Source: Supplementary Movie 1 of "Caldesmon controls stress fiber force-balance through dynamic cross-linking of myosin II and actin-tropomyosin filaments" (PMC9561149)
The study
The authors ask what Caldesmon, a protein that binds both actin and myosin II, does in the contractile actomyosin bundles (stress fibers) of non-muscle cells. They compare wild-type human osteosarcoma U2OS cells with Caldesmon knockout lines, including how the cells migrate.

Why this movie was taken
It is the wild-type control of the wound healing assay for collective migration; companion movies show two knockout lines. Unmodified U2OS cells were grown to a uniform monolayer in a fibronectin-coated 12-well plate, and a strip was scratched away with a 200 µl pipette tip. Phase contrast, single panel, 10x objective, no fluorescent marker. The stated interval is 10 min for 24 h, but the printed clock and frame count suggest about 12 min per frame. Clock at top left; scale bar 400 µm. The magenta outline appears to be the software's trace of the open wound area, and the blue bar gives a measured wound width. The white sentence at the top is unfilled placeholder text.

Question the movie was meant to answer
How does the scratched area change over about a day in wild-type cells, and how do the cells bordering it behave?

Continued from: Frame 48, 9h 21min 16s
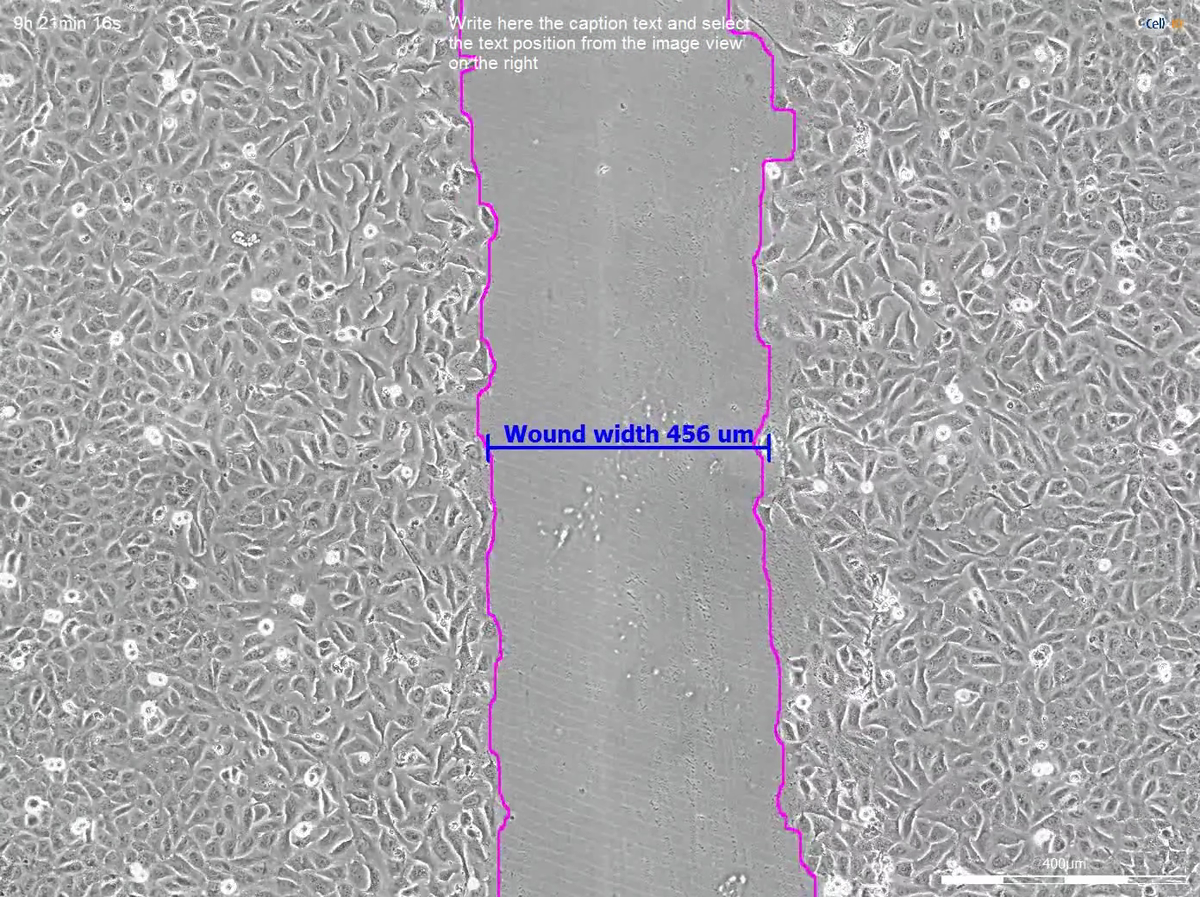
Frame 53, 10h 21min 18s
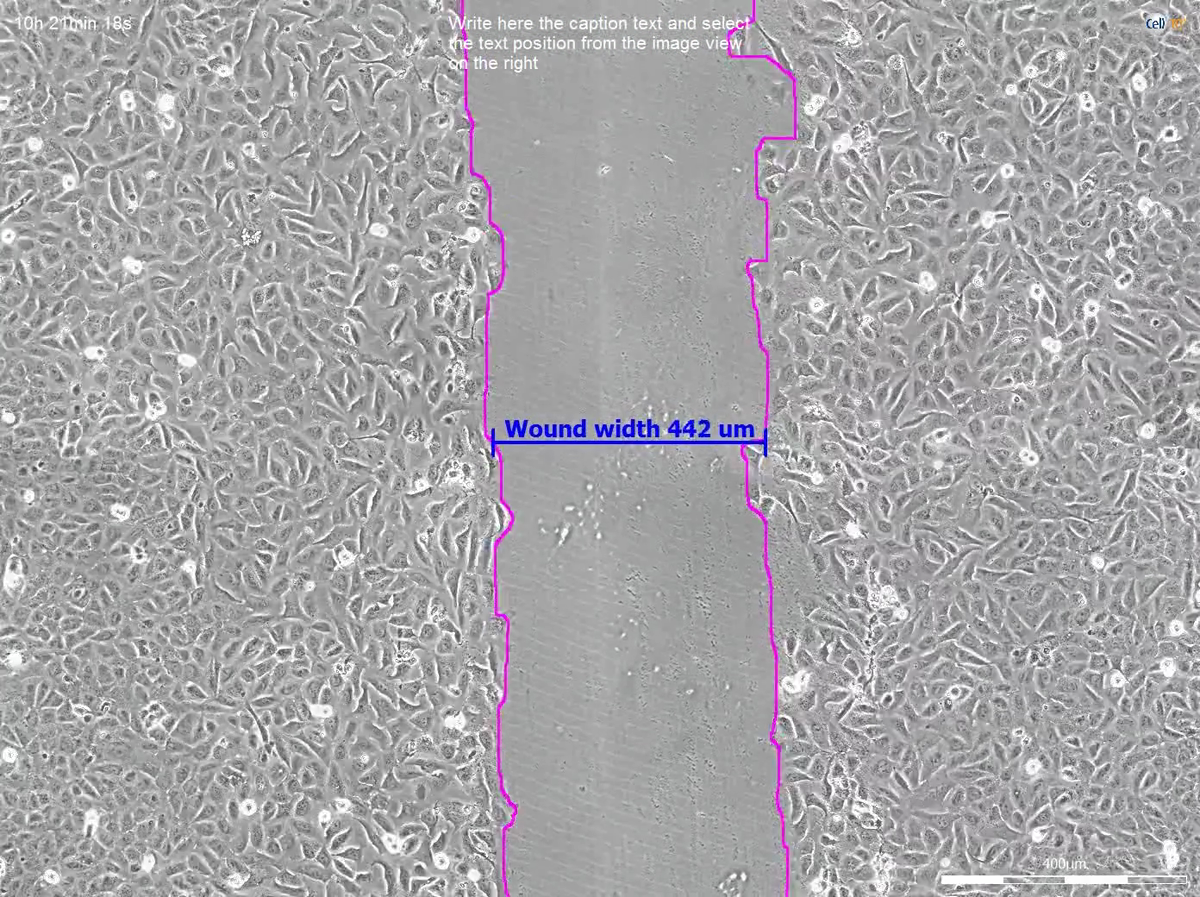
The wild-type sheets keep creeping into the gap without recovering their earlier speed. Most border cells on each side gain about 10–15 µm in the hour. One left-side cell near mid-height bulges about 30 µm forward but stays joined to the margin, so advance is uneven yet still collective.

The border cell that rounded up on the upper right flattens again by about 9h 57min, as expected of a completed division, although its daughters are not clearly resolved. At the lower right margin, other border cells round up by about 9h 45min. Such cells probably stop pulling for a while, but too few do so to explain the overall slowing.

About 260 µm inside the right sheet, a rounded cell becomes a doublet within roughly 35 minutes and shifts less than 10 µm. That is no sign that followers have stopped: neighbouring parts of the right sheet drift only about 5 µm per hour at this depth, against 8–9 near the border, so the whole sheet is slow and the cell is close to average.

The real gap is roughly 465–485 µm, against the software's 442 µm.

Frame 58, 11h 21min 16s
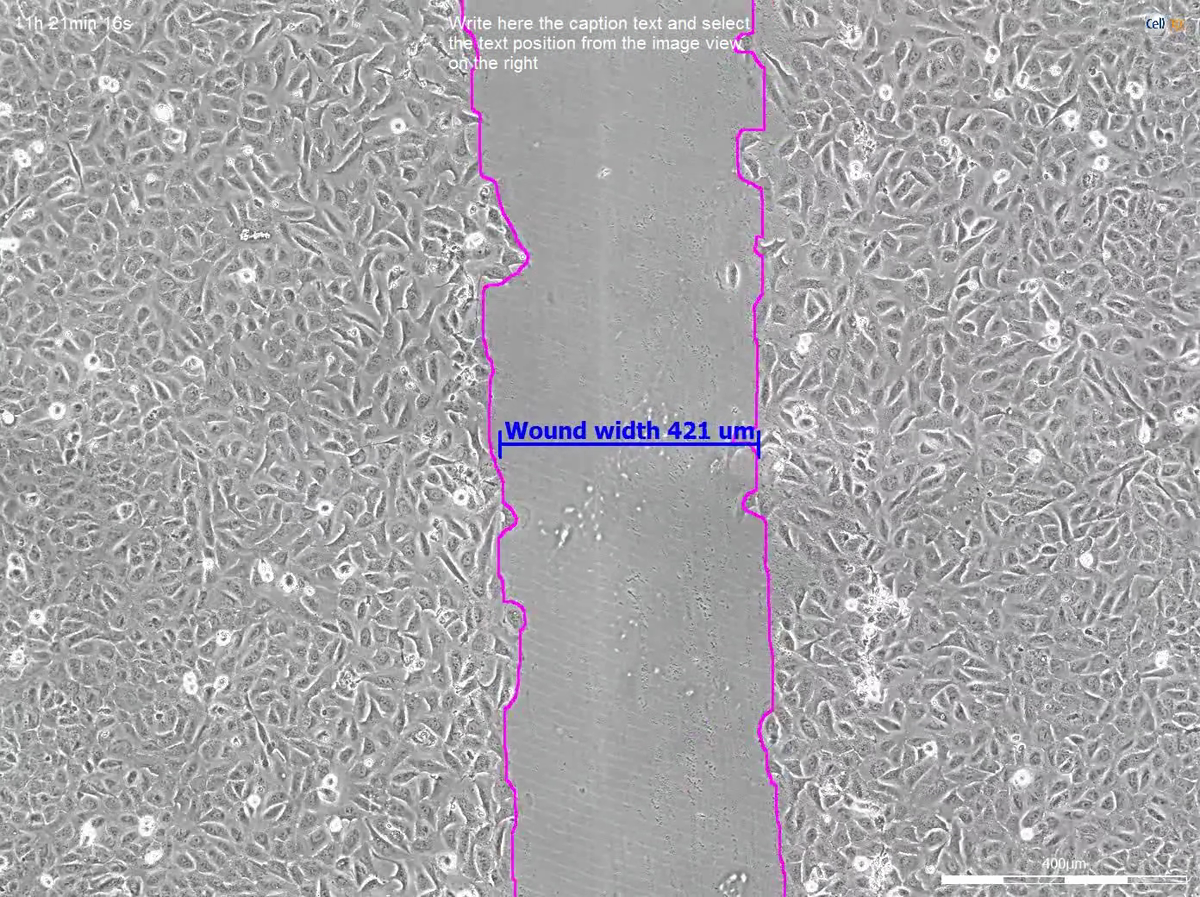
The wild-type fronts are still creeping inward, but increasingly unevenly. Most border cells gain about 5–20 µm in the hour, while a small group in the upper left advances steadily by roughly 40 µm, forming a blunt point still joined to the sheet. The left-side bulge noted earlier barely moves, so a locally advanced cell does not necessarily become a lasting leader. Differences in protrusion, adhesion or contraction could cause this variation.

On the upper right, a border cell already protruding an hour ago ends up just ahead of the margin, apparently detached, though a thin connection could go unseen. Such departures remain rare.

About 60–75 µm behind the right front, a cell rounds up and becomes a doublet within about 25 minutes. The pair shows no gapward drift while the nearby margin advances by perhaps 15–20 µm, as expected of weakly adherent mitotic cells. It is not typical of its surroundings: averaged over the right sheet, cells out to about 400 µm behind the front drift gapward at roughly 7–12 µm per hour, so followers as a group do keep coming.

The real gap is roughly 430–450 µm, against the software's 421 µm.

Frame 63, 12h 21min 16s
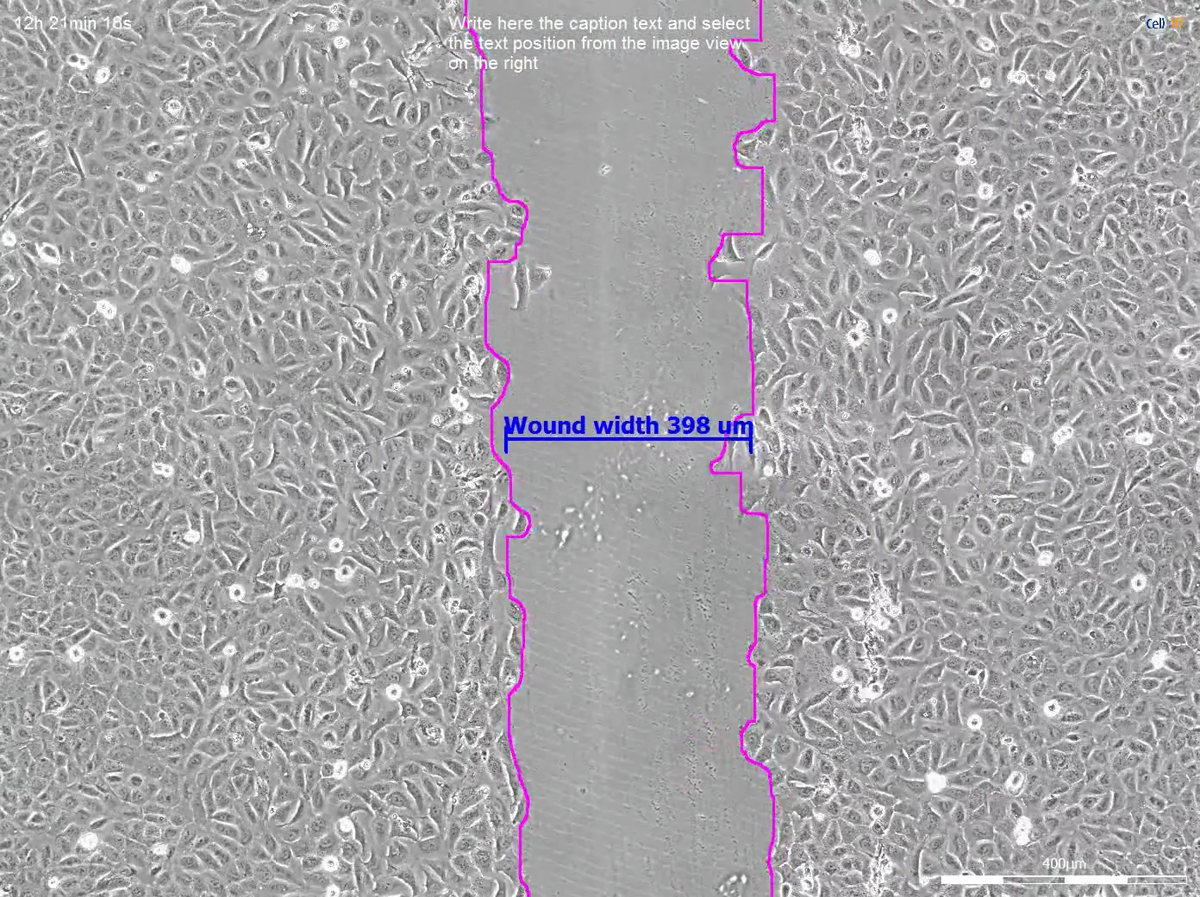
The wild-type sheets still advance slowly, but cells at the fronts now exchange places between leading and trailing. Most left border cells gain about 10–20 µm, and right ones from almost nothing to 25 µm.

The left upper point advances another 30–35 µm, and by 12h 21min two of its cells stand apart from the margin. Their pull probably exceeded the grip of loose cell-cell contacts, though a thin lamella could still join them. On the upper right the reverse happens: a border cell extends toward the apparently detached one and they meet by about 12h 09min, so separation there was brief. Leaving the front does not commit a cell to independent migration.

About 220 µm inside the right sheet, a cell rounds up and becomes a doublet within roughly 25 minutes, shifting less than 10 µm. The sheet around it is not at rest: on both sides, cells out to some 300–400 µm drift gapward at about 6–10 µm per hour, close to the border cells' own pace. The broad rim therefore moves nearly as a block, and rounded cells can lag it.

The late rise from 393 to 398 µm is not retreat: the software mainly dropped the two separated cells. The real gap is roughly 405–425 µm.

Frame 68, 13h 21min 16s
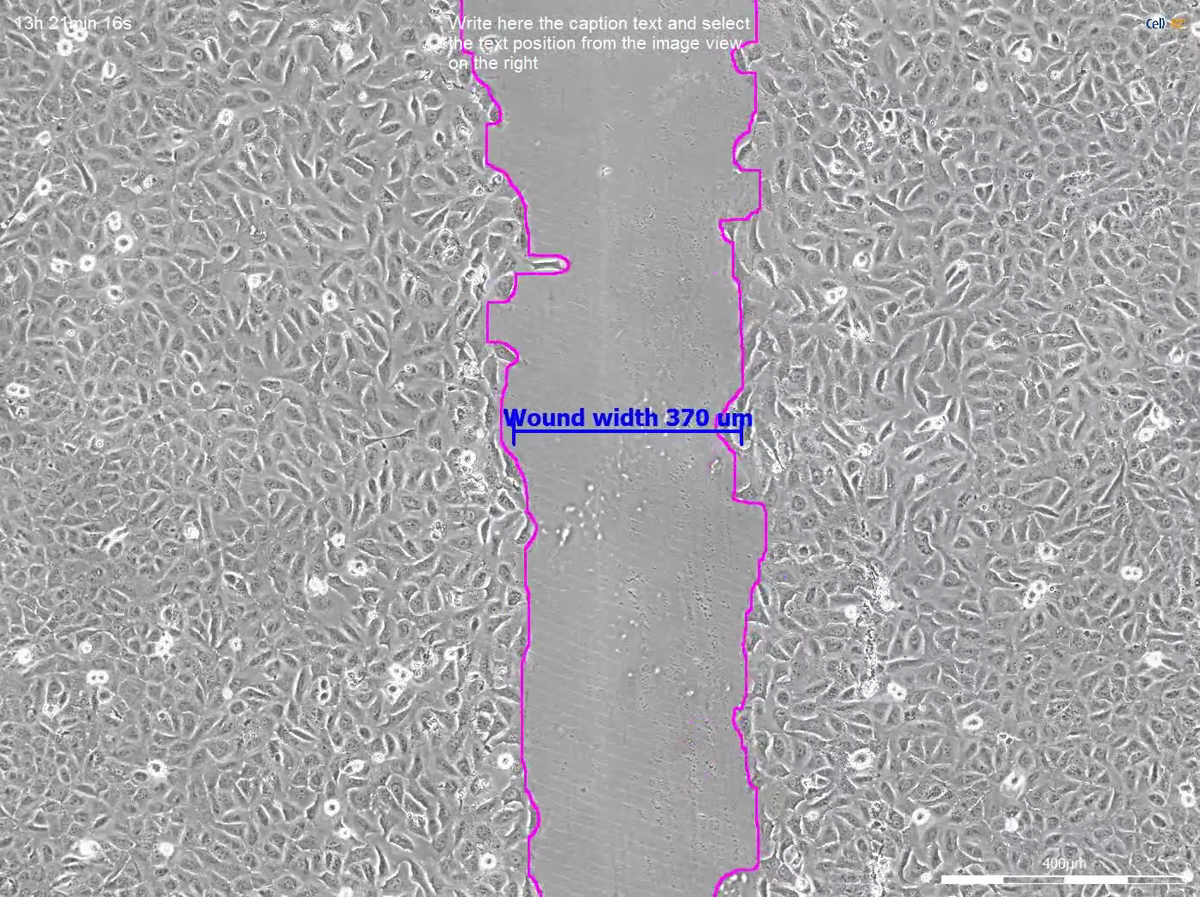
The wild-type sheets keep closing the gap at about the same slow pace, and the left upper point re-forms as a connected group. The two cells that stood apart lie close against the margin again within about 12 minutes, as the sheet catches up. One then stretches into a narrow spindle pointing straight into the gap, its tip gaining roughly 30 µm. Protrusion at one end with a still-anchored rear would give this shape. The notch just below barely advances at its base, so this cell does not visibly draw its neighbours along.

Elsewhere, border cells gain about 5–30 µm on the left and 0–30 µm on the right, where the upper cells that met earlier make no net progress. Rounded cells about 290 and 550 µm inside the left sheet become doublets by 12h 45min without clear gapward drift. Averaged over the left sheet, though, cells still move gapward at about 8–10 µm per hour out to roughly 400 µm, and about half that beyond, so followers keep closing up even where a single dividing cell stays put.

The software's brief dip to 375 µm partly reflects debris traced as cells; the real gap is roughly 375–395 µm.

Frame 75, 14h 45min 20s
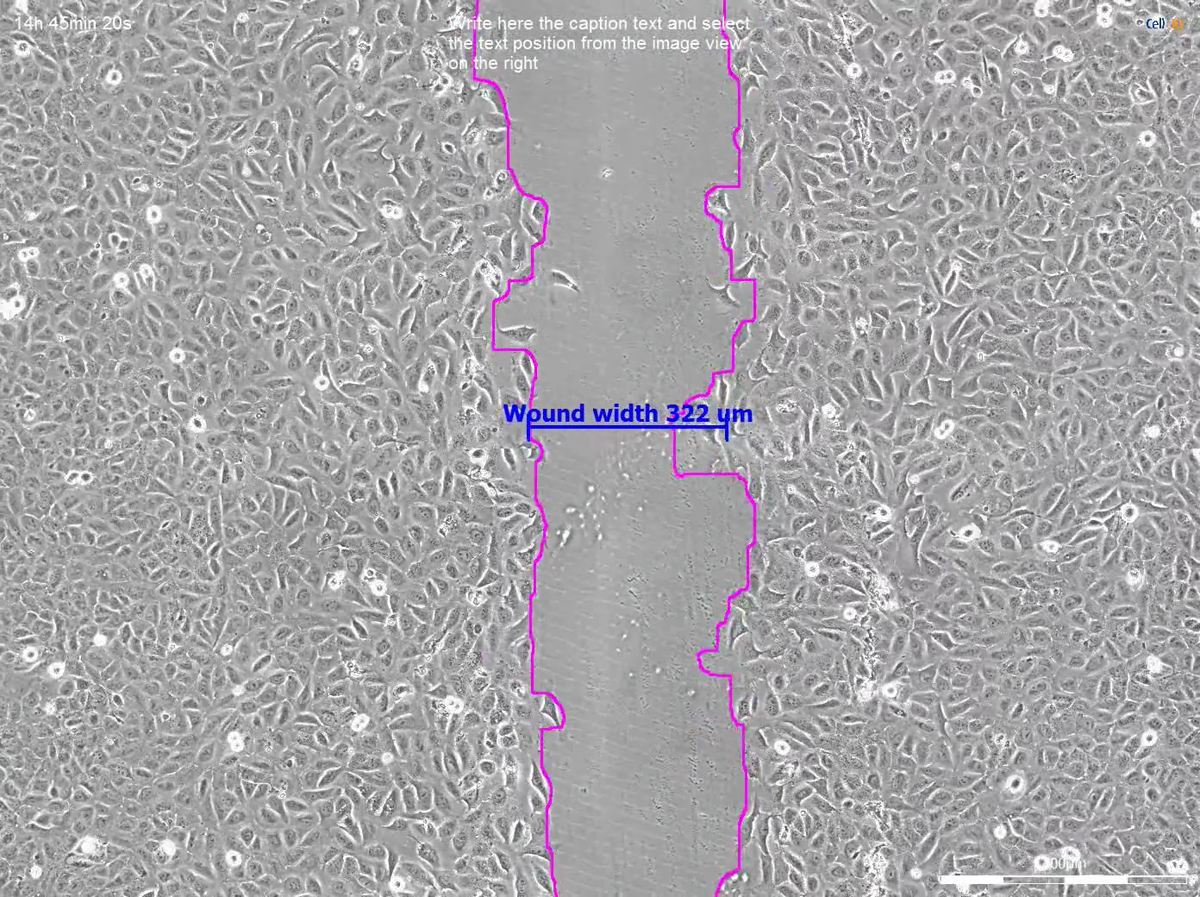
The wild-type sheets keep closing the gap collectively, at roughly the previous hour's slow pace, while a cell that breaks free gains nothing by it. The left-side spindle releases its rear from the margin by about 13h 33min, and its body shifts some 25 µm forward as it shortens, supporting an anchored rear that finally let go. It then changes shape repeatedly without further gapward progress. Without crowding neighbours, it may lack a cue that keeps protrusion pointed forward.

Border cells meanwhile gain about 10–45 µm on the left and 0–30 µm on the right. In the notch below the detached cell, a border cell now stretches into the open space, so lagging stretches of front can catch up. A branched cell also reaches out from the right.

More than 600 µm inside the left sheet, a rounded cell becomes a doublet within about 25 minutes without visible drift.

The software omits these outlying cells but counts some bare substrate at mid-right; the real gap is perhaps 325–350 µm.

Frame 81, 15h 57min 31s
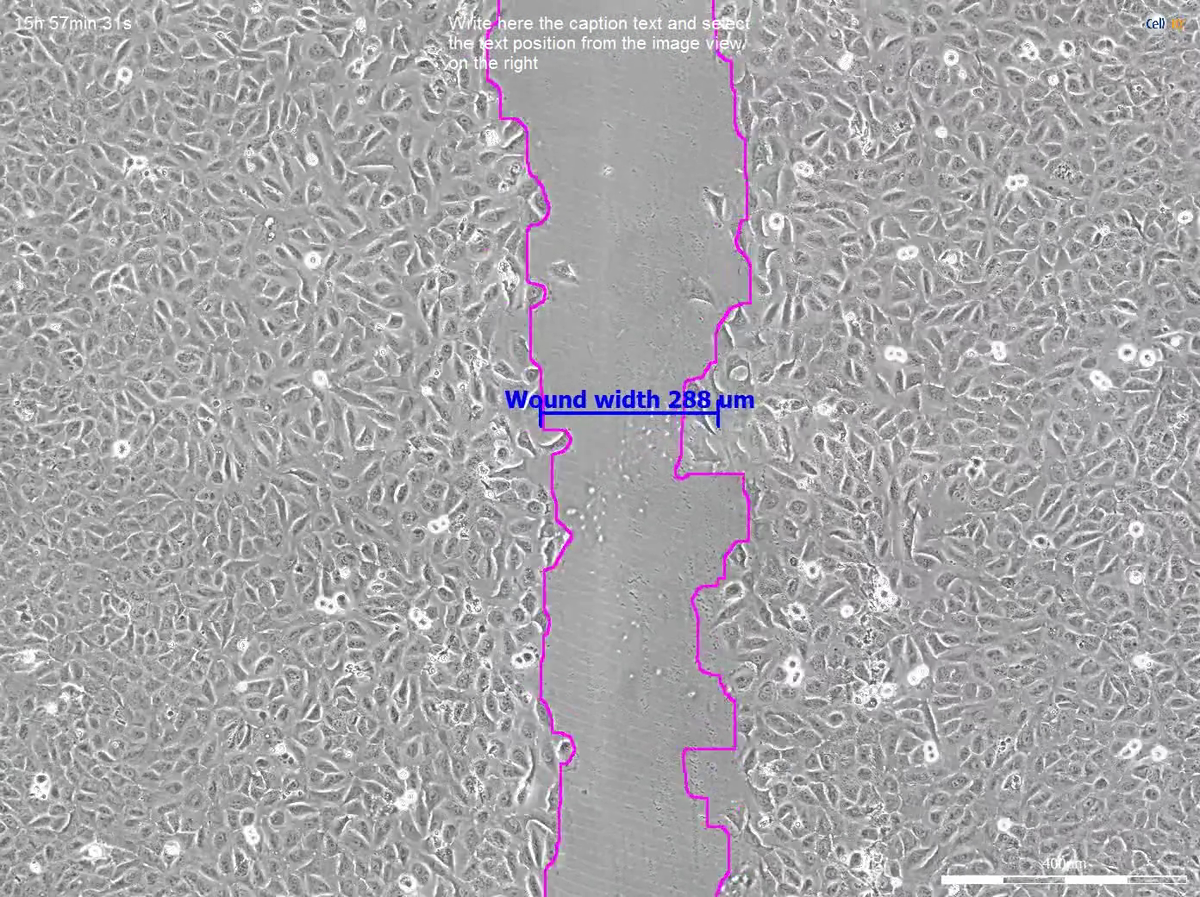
The wild-type sheets keep closing the gap collectively at about the same slow pace, mainly because lagging stretches fill in. On the left, cells occupy most of the former notch, leaving a straighter margin; border cells elsewhere gain about 10–25 µm. Crowding behind the notch and free space ahead probably favour this evening-out. The right side is patchier, from almost nothing to about 25 µm.

The detached left cell briefly becomes compact, then spreads again without net progress, while the sheet draws close behind it. On the upper right, one cell stands apart from about 14h 57min and hardly advances; the branched cell below reaches perhaps 20 µm further. Isolation again brings little lasting gain.

A left border cell rounds up by about 14h 57min and is a clear doublet by 15h 45min. It stays in place while the surrounding margin gains roughly 20 µm, so dividing edge cells probably contribute little traction.

The software traces some debris and bare substrate as cells; the real gap is perhaps 300–325 µm.

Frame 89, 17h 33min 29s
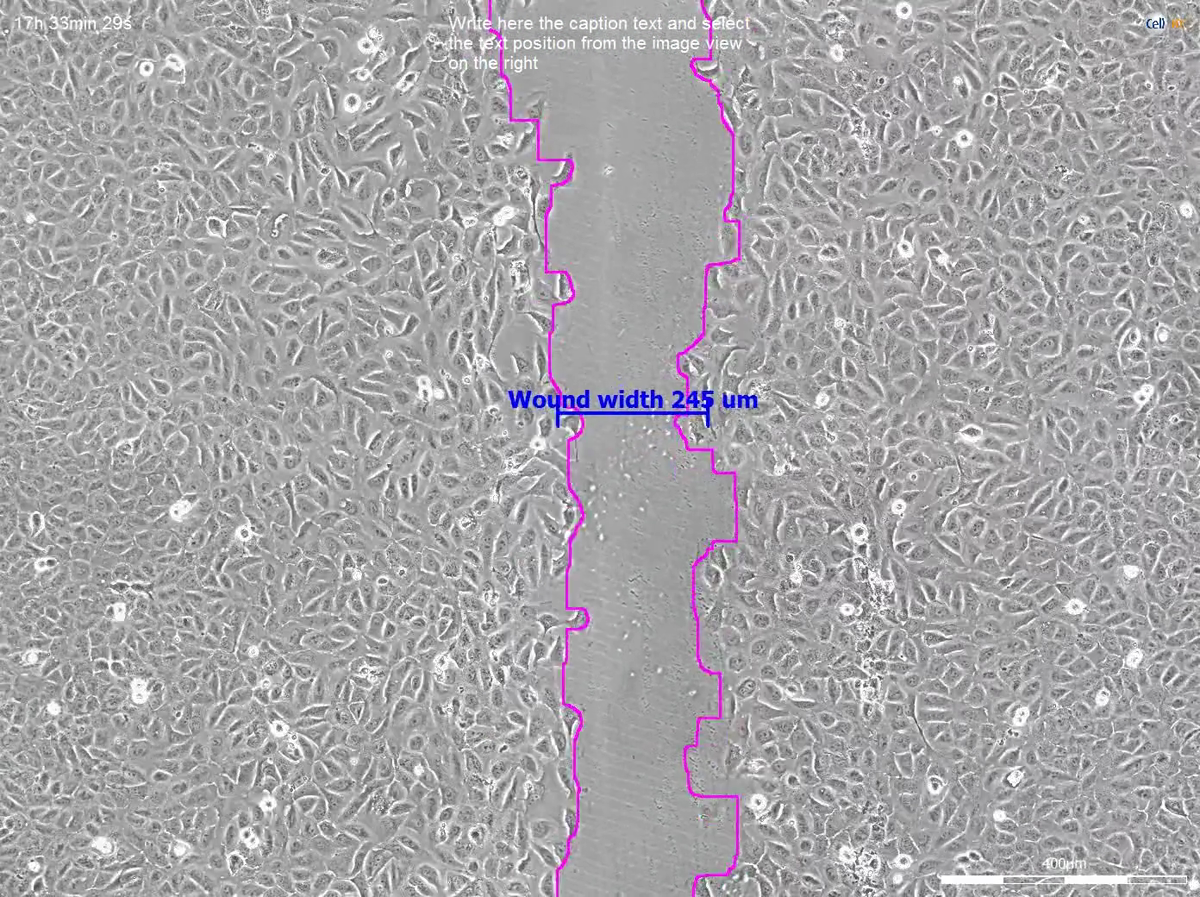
The wild-type sheets keep closing the gap at about the same slow pace, and outlying cells come back into the fronts. By roughly 16h 33min the left sheet has reached its detached cell, which changed shape but hardly advanced. Over the next 15 minutes or so, the right sheet closes around the branched cell, which also seems to draw back slightly. Reincorporation therefore comes mainly from the sheet's more persistent movement, perhaps because crowded neighbours keep protrusions directed toward free space.

Most left border cells gain about 20–40 µm in 1.6 h. The right side stays patchier, with clear filling around the branched cell but only about 0–20 µm lower down. Behind the left front, a smooth pale area now about 80 µm across suggests a broad, thin lamella, although an enclosed bare pocket could look similar.

The software's drop from 288 to 245 µm partly reflects counting these outlying cells as front; the real gap is perhaps 270–300 µm.

